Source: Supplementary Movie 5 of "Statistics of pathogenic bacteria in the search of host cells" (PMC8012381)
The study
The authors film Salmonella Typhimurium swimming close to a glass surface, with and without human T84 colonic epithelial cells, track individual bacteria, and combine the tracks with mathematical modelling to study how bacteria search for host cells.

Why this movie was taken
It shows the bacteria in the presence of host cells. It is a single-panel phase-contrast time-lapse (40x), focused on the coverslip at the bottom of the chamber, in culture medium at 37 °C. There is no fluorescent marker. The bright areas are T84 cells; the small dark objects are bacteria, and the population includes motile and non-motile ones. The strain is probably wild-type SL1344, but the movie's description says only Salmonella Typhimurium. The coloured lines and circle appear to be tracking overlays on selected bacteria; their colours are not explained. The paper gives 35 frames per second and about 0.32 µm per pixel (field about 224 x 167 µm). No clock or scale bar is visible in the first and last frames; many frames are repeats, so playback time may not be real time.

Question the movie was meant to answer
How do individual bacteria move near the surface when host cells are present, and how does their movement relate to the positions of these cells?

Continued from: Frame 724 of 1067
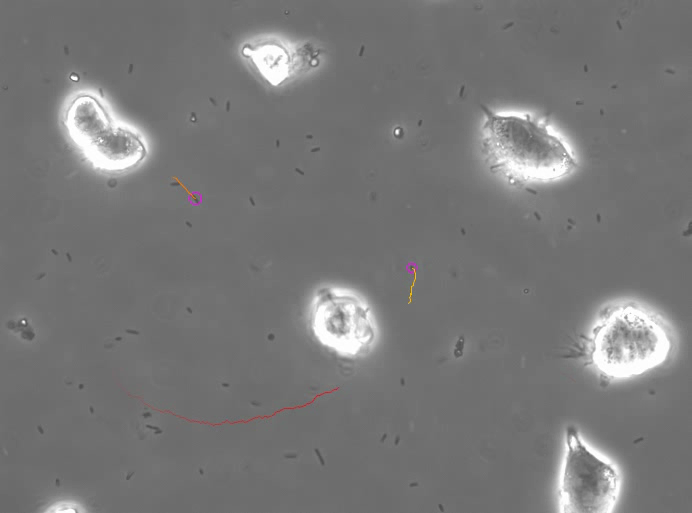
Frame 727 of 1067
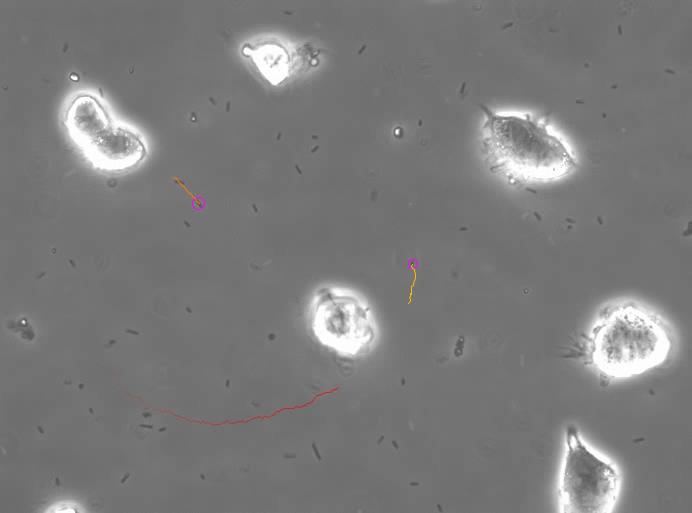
Salmonella's brief left bend near the central T84 cell now looks like a transient kink, not a real turn. That swimmer gains only about 1.5 µm, and its newest stretch swings back toward its earlier heading, leaving a small hook in the path. Body wobble, a momentary loosening of the flagellar bundle or tracking error could each explain it. The swimmer from the paired T84 cells continues nearly straight outward for almost 2 µm, with no host near its path.

The two rods that met at lower left now lie about 5 µm apart, so this contact also failed to hold, which supports chance encounters over aggregation. Other rods, including one below the upper-right cell, rotate through large angles with little travel, as Brownian rotation predicts. A blurred rod appears just below the right-hand cell, probably arriving from another depth or swimming in between frames; release from the host was not seen. The T84 cells show no response.

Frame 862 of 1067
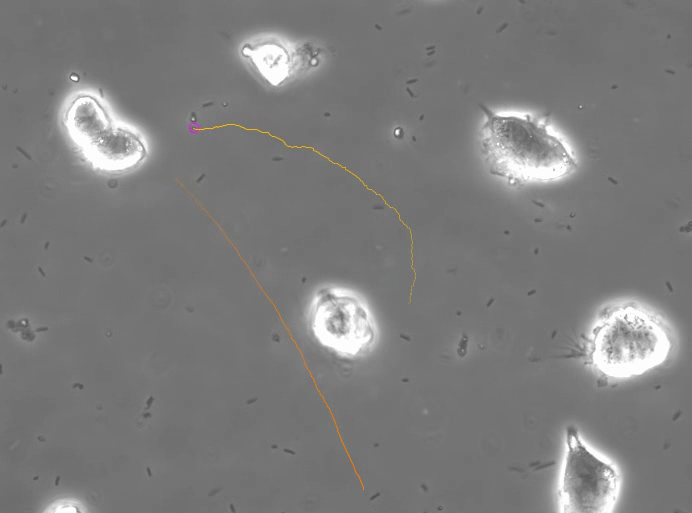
Salmonella's near-surface swimming carries both tracked bacteria past or between hosts, turning in opposite senses. The swimmer from the paired T84 cells travels about 105 µm at a steady 0.9 µm per frame. It passes within several micrometres of the central cell without slowing, and its gentle right bend of about 20° takes it away from that host, so attraction is not evident. Its track ends where it meets two other rods near the lower edge of the field. It probably swims out of view soon after, although the crowding leaves its identity there uncertain.

The swimmer that passed the central cell covers about 90 µm, near 0.7 µm per frame, and arcs left by roughly 100°, so its left turning persists despite the earlier kink. Around frame 817 a second tracked rod lies about 4 µm away and the path has a small step, so an identity switch is possible. It is now passing beside a stationary round body on its way toward the pair.

Contact can last much longer. The small bacterium on the central cell's rim creeps from the right flank over the top and is no longer distinguishable after about frame 850, having stayed at the edge for more than 250 frames. Its drift of about 0.1 µm per frame suggests loose holding or weak swimming along the edge, not firm docking. The T84 cells show no response.

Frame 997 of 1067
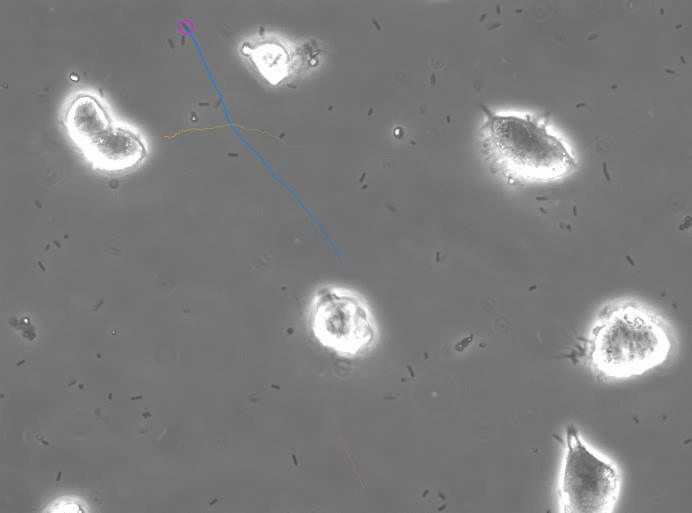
Salmonella here shows both brief deflection and apparent capture at hosts. The left-turning swimmer covers another 10 µm toward the paired T84 cells, where its track ends. It stays visible, slips along their lower-right edge from about frame 883 and leaves beneath them as a blurred body by about 911, so it skirted the pair without docking.

Around frame 905 a new track starts about 8 µm from the central cell. This rod was seen swimming up to the cell's right flank at about frame 869, swinging round along the rim and coming off the top by about 895, so the host redirected it. It then covers some 90 µm at a very even 1 µm per frame, drifting left before kinking right by about 30° without losing pace. A brief loosening of the flagellar bundle or a change in contact with the glass could redirect it; no host lies near enough to the kink for collision with a cell body to be likely.

At the right-hand cell, another rod swims in from below and stops in the fan of projections at about frame 925, where it only pivots thereafter. The rod at the base of the fan also remains. Repeated arrests here could reflect adhesion or entanglement. The T84 cell bodies show no clear response.

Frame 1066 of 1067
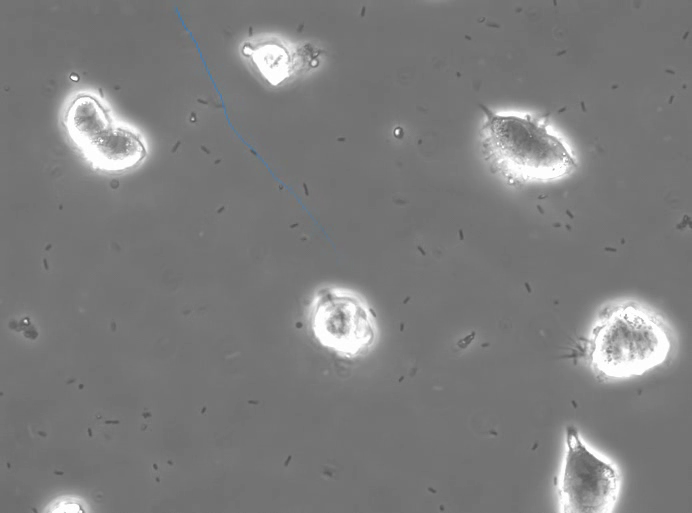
Salmonella's search ends with fast swimmers still passing hosts while a few bacteria stay in contact. At the right-hand T84 cell, the rod that swam into the projections and the one at the base of the fan both remain to the last frame, showing only small movements. They are the best candidates for attachment in this movie, but trapping between projections would look the same and invasion is not shown. A rod also lingers at the central cell's upper edge, pivoting for most of this interval.

The tracked bacterium gains about 6 µm early in the interval and probably leaves the field, since its track does not lengthen again. Another rod comes from open glass beside the central cell, grazes its right flank at about frame 1020 and swims some 45 µm toward the upper hosts at nearly 1 µm per frame. Its heading barely changes, so this is a grazing pass, unlike the preceding tracked swimmer that was turned along the same rim. Similar departures from one flank therefore need no shared chemical cue.

A slower rod shifts some 9 µm toward the paired cells, by weak propulsion or drift. The T84 cells show no clear response.

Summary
Salmonella searches by swimming with rotating flagella close to the glass. In earlier work, hydrodynamic forces hold swimmers near surfaces and curve their paths, making the search almost two-dimensional. Here, tracked swimmers kept fairly steady individual paces, from about 0.3 to 1.1 µm per displayed frame, while other rods mostly rotated in place. Speeds per second remain uncertain because the playback may repeat frames.

Most tracks that stop near a T84 cell mark lost tracking, not capture: the bacteria stay visible along the rim and swim away. This happens at the central cell by 124, 400 and 706, probably also by 556, and at the paired cells by 508 and 997. One left-turning swimmer probably visited the central cell, the pair, the central cell and the pair again between about 299 and 911. Some contacts lasted longer but ended: about 90 frames at the central cell before 225, about 170 for a longer rod there until about 420, nearly 60 at the right-hand cell's projections until about 489, and more than 250 for a bacterium creeping along the central rim until about 850. Two rods stopped at the right-hand projections, near 575 and 925, and remained to the end. No invasion or clear T84 response is shown.

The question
The movie answers partly. It clearly shows individual differences in pace and smooth near-surface paths that curve either way, with occasional kinks (400, 556, 862, 997). Host positions matter as obstacles: swimmers pass, follow the rim and are redirected, or are held for a time (124, 265, 400, 508, 706, 997). In earlier work, Salmonella similarly stops at rounded cells and even at glass beads, without needing chemotaxis, and stopping is far commoner than docking (PMC3406100). Curved swimming can explain most approaches here, and I saw no consistent turn toward hosts, but these few tracks cannot exclude attraction. One circling swimmer travelled about 140 µm near the central cell before touching it (556), which fits the authors' remark that circling bacteria find hosts less efficiently; one example cannot test it. The host-free movies of the same study also show loops and left-hand arcs, so hosts are not needed for curvature. Encounter rates need many more tracks.

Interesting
Opposite turning: right and left arcs occur over the same glass (556, 862). In simulations, turning direction near a wall depends on surface slip (PMC4438609), so boundary conditions, swimming height or flagellar rotation may differ between individuals. I am confident of the arcs, not the cause. Image labelled flagella in three dimensions and compare smooth-swimming *cheY* mutants.

A motile filament: an 18 µm bacterium swam more than 200 µm by 556. Flagella apparently kept working despite blocked or delayed division, perhaps after stress. I am confident of its motility, but not its origin. Label septa, DNA, flagella and an SOS reporter, then follow its host contacts.

A sticky fringe: the right-hand cell's projections held one swimmer reversibly (508) and two rods to the end (610, 997, 1066), yet a fast swimmer crossed their tips freely (415). Adhesion or entanglement could explain this. I am confident that rods stop there, not that they bind. Use fluorescent bacteria, a host membrane label, and adhesin or type III secretion mutants.

